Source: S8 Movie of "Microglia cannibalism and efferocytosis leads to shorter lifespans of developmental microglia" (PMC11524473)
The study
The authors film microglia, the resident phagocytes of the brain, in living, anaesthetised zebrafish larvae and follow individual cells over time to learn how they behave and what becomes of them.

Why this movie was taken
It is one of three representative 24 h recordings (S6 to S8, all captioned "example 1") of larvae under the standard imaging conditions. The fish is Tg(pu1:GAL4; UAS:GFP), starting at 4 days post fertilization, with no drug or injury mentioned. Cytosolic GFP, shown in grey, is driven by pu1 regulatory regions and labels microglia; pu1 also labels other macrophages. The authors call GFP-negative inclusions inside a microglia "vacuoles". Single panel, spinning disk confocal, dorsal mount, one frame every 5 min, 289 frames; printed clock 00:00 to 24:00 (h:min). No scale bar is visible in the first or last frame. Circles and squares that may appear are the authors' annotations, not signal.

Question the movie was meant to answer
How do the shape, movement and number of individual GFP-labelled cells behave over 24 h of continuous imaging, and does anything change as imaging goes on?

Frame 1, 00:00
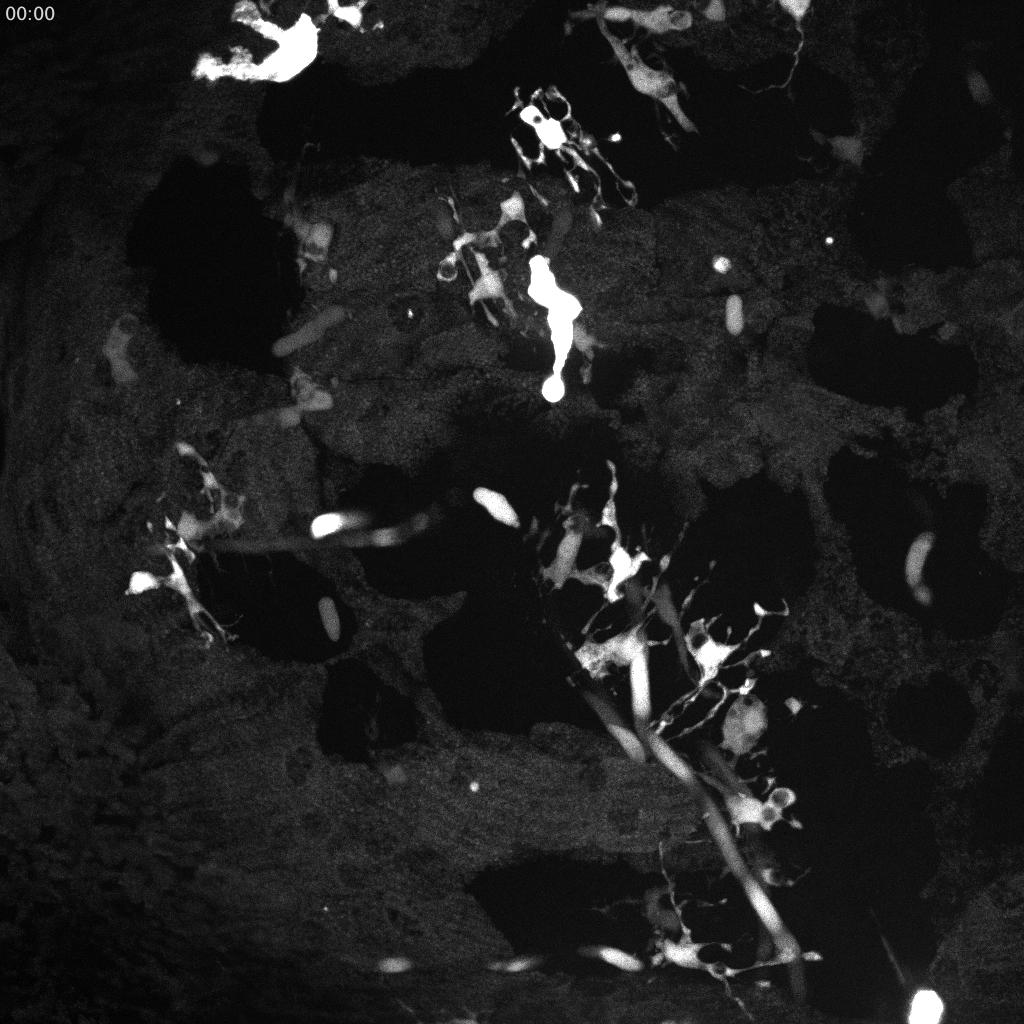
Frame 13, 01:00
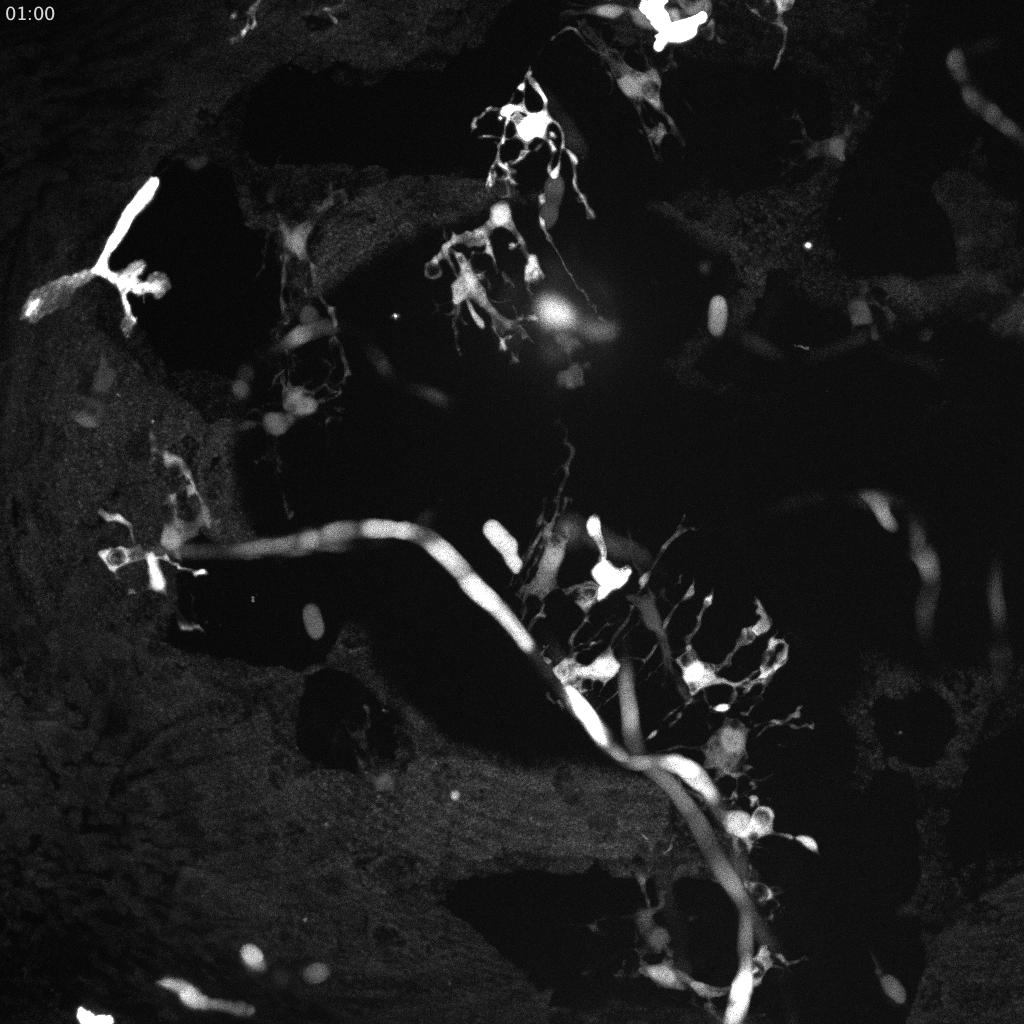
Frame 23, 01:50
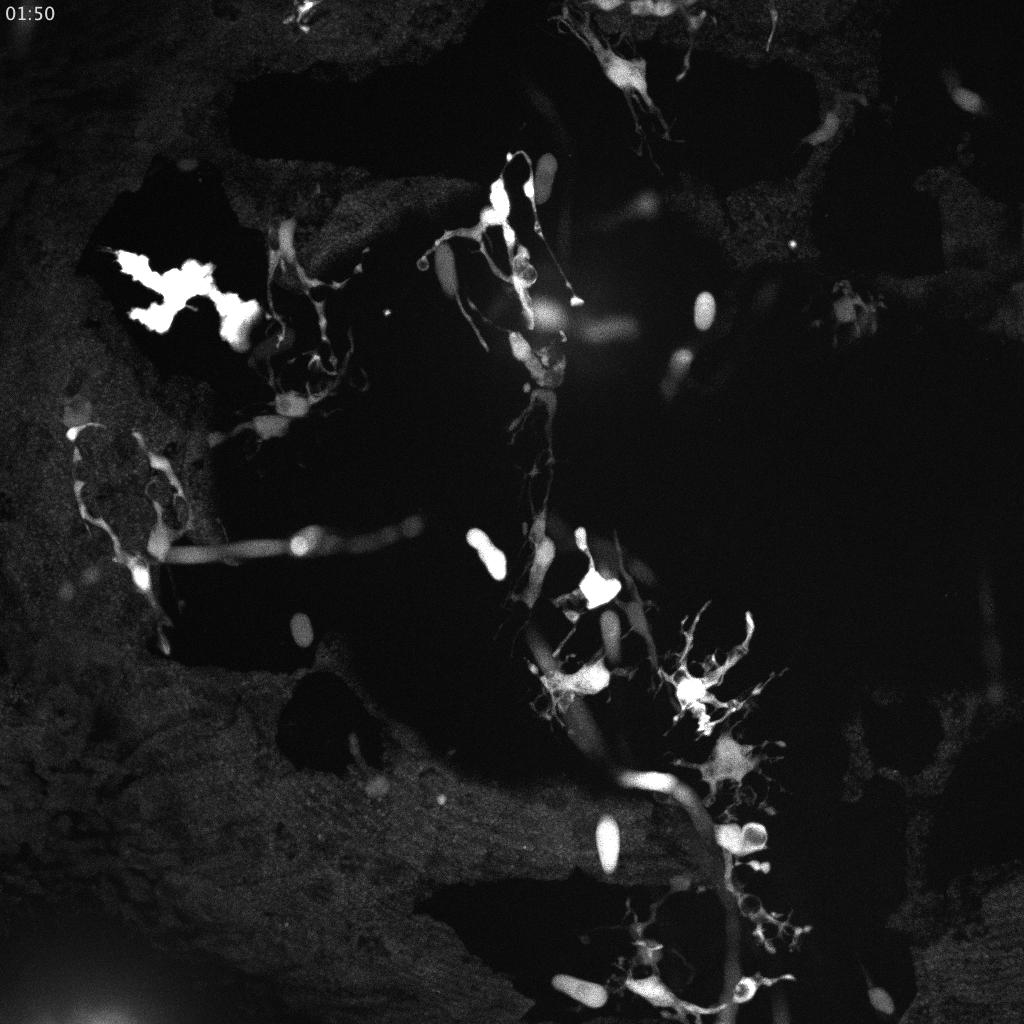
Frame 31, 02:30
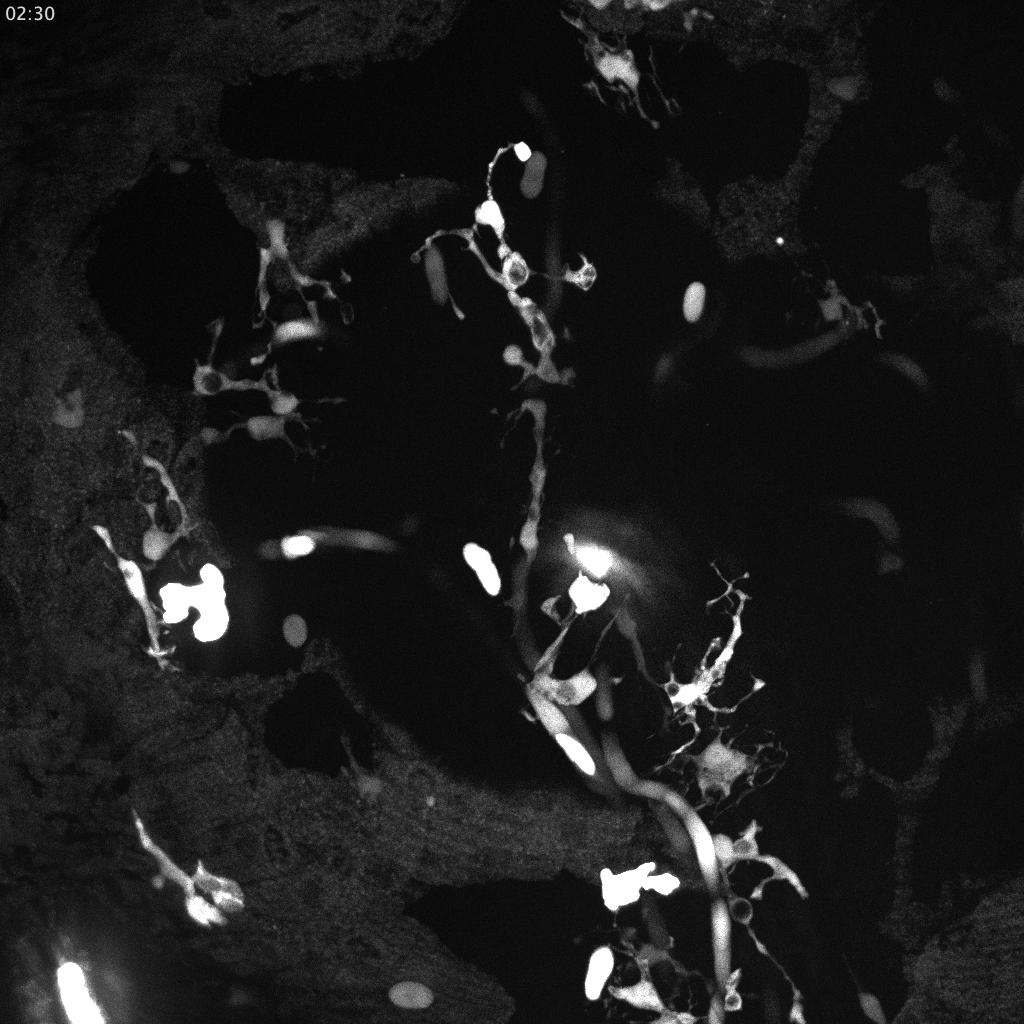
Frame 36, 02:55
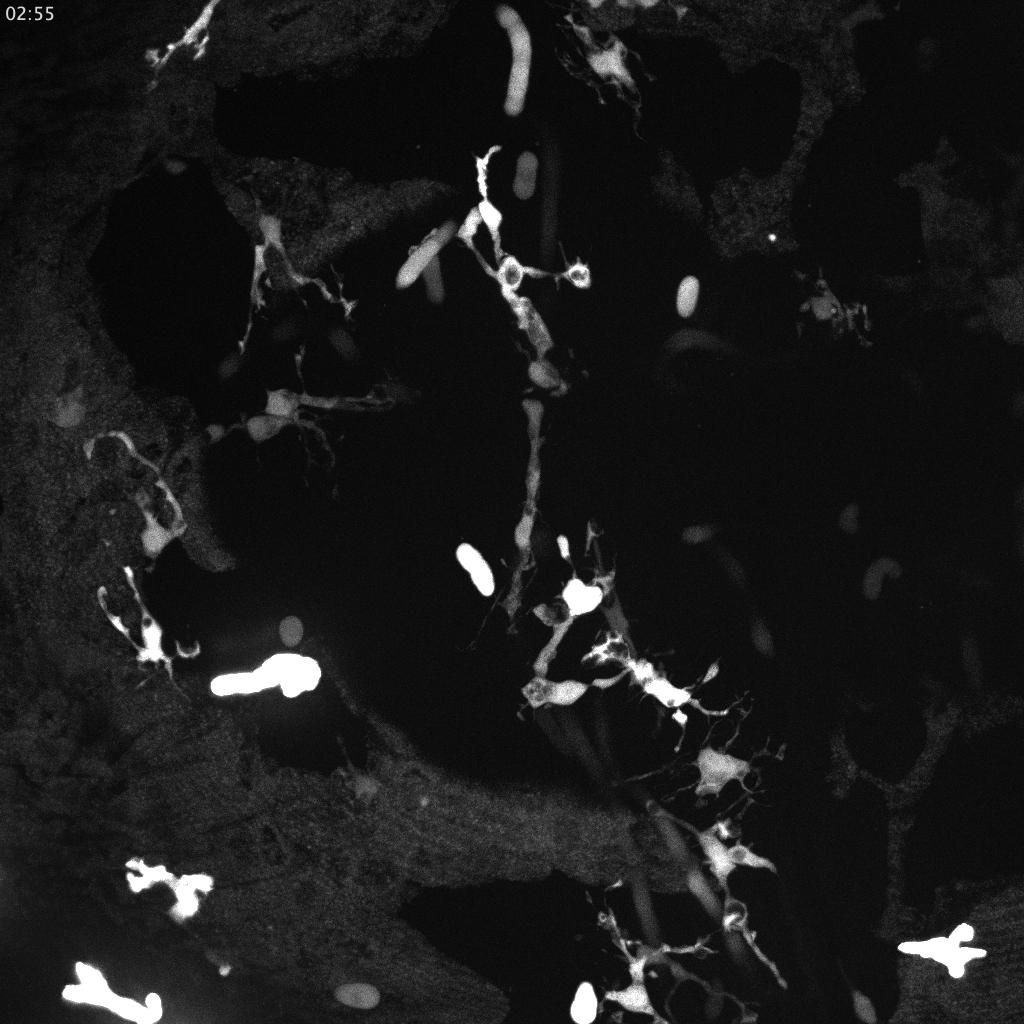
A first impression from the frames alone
The body microglia repeatedly ignore changes shape like a lodged blood cell, so it may be shielded inside a vessel. Seen: at 00:00 it is a tilted elongated oval similar in form to other smooth ovals. It becomes nearly circular by about 02:55-04:05, stays round for hours while dimming, and looks oval again around 20:30-21:55. It lies beside the former flow path, and other ovals also stay lodged for many hours without being eaten. Known: fish red cells are flattened ellipses, so rotation or swelling could change their outline. Inference: repeated contact without removal may reflect an endothelial barrier, not discrimination between live and dying targets. This is a simpler reading than the one in my summary.

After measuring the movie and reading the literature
A probable stray blood cell that microglia leave
One smooth, weakly fluorescent body in a larval fish brain, probably a red blood cell, goes from oval to round to a smaller oval over a day and was still there after all six completed microglia overlaps, but neither its identity nor a protecting vessel wall could be tested.

What could not be tested comes first. There is no vessel or red-cell marker, no z-stack and no scale bar in S8. Identity, true contact and shielding are therefore inference, and the only available geometric test went slightly against pure rotation.

What is seen is one body in one fish. It starts as a smooth 43 x 17.5 px oval, becomes 28.6 x 27.6 px by frame 100, stays nearly round until about frame 212, and ends as a 26-28 x 18 px oval. Microglia overlap it in seven episodes totalling 47 frames, and it is visible again after all six that finish. In the seventh, frames 270-289, it is mostly hidden; a matching grey patch reappears at frames 287-289, so the final fate is open.

The likeliest biology is a stationary, GFP-labelled red cell that reorients and also shrinks. Its form matches other ovals in the field, labelled cells stream through vessels early in S8 and S7, and a roughly 42 x 27 x 17 px ellipsoid can look like each of the three outlines. The short axis returns to its starting length. Against rotation alone: the rigid bound fails by 2.1 px in this body while five of five other ovals pass; its axes do not exchange overall (rho -0.12, five of five others negative); the long axis never returns; and it loses 30% of its area late while oval B loses 5%. Real rounding followed by shrinkage stays a serious rival.

The proposed vessel shield is undecided. The body is outside the lit vessel, but could lie in an unperfused capillary. A free cell that microglia leave, or microglia passing at another depth, explain the view as well. Its net movement and dimming across the longest completed overlap match oval B, so I withdraw both as signs of contact. The largest shape change came before the first counted overlap.

Near-rounding repeats in none of four other movies; a milder axis exchange occurs in one of two long-tracked ovals in S6. Main Figs 1-4 and the passages read do not report it.

Contact without uptake is already described in a larval fin wound (PMC13234416), and many red cells injected in adult zebrafish brain remain uneaten at two days. What remains is a single unmarked brain example.

Side note, by eye only: vessel streaks leave the field after about frame 66 in S8 and 116 in S7. Loss of flow, known in embryos under prolonged tricaine, and drift or dimming are not separated.

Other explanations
1) Real rounding of a blood cell followed by shrinkage, without rotation: about 30%. For: no return of the long axis, area loss, failed bound. Against: return of the short axis within minutes to its starting value; milder reversible exchange in ovals C and S6 right. 2) Rounded or dying microglia or debris: about 8%. For: authors describe rounding before bursting (Fig 1f,j). Against: already a smooth oval at 00:00, no burst, still there after 6 of 6 completed overlaps; the one arrowed debris item in S3 is punctate. 3) Cell free in tissue or fluid space, touched but not eaten: about 35%, at least as likely as a vessel wall. 4) Microglia only pass above or below: about 35%, not excludable in projection. For proximity: processes follow the outline at f49-51, f84 and f270. Against: no lasting displacement relative to oval B. 5) Uptake by the second microglia at f270-289: about 20%; the patch at f287-289 speaks against it but is faint and partly hidden. 6) Focus, bleaching or drift producing the shape change: about 5%. The net dimming at the long overlap does match oval B, so dimming is not evidence of microglial action.

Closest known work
Nearest: PMC13234416 (opened, passages read), larval zebrafish fin wound, gata1a:DsRed red cells and mpeg1 macrophages: close contact with no direct phagocytosis seen; red cells vanish by lysis and debris is eaten. Same: contact without visible uptake. Differs: wound, 6-10 hpa window, markers present, cells disappear. PMC12771552 (opened, passages read): injected red cells in adult zebrafish brain, about 41-43% of control cells in phagocytosis at 2 days, so uneaten red cells are common. PMC4526548 (opened, passages read): prolonged tricaine severely reduces blood flow in embryos. Abstract only: PMC12421804, PMC8882619. Left as new: only one unmarked example, in unwounded larval brain, followed for 24 h through repeated microglial overlaps.

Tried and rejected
Earlier claims withdrawn: that the body shifts on its own by a few px (net shift equals oval B); that halving of its signal during contact supports proximity (net dimming equals B; the dip has 3 fits); that overlap was confined to late frames (7 episodes found). Rigid rotation alone: not passed (2.1 px). Prolate cell rounding at constant volume: rejected (6,860 to 11,600 to 4,100 px3). Body inside the lit vessel: rejected by projections. Plain engulfment at f270: not supported, not excluded. Automatic streak count is contaminated by microglia and not used. First trackers jumped during contact and were replaced; B early, H, late right and S7 mid tracks failed or were too short.

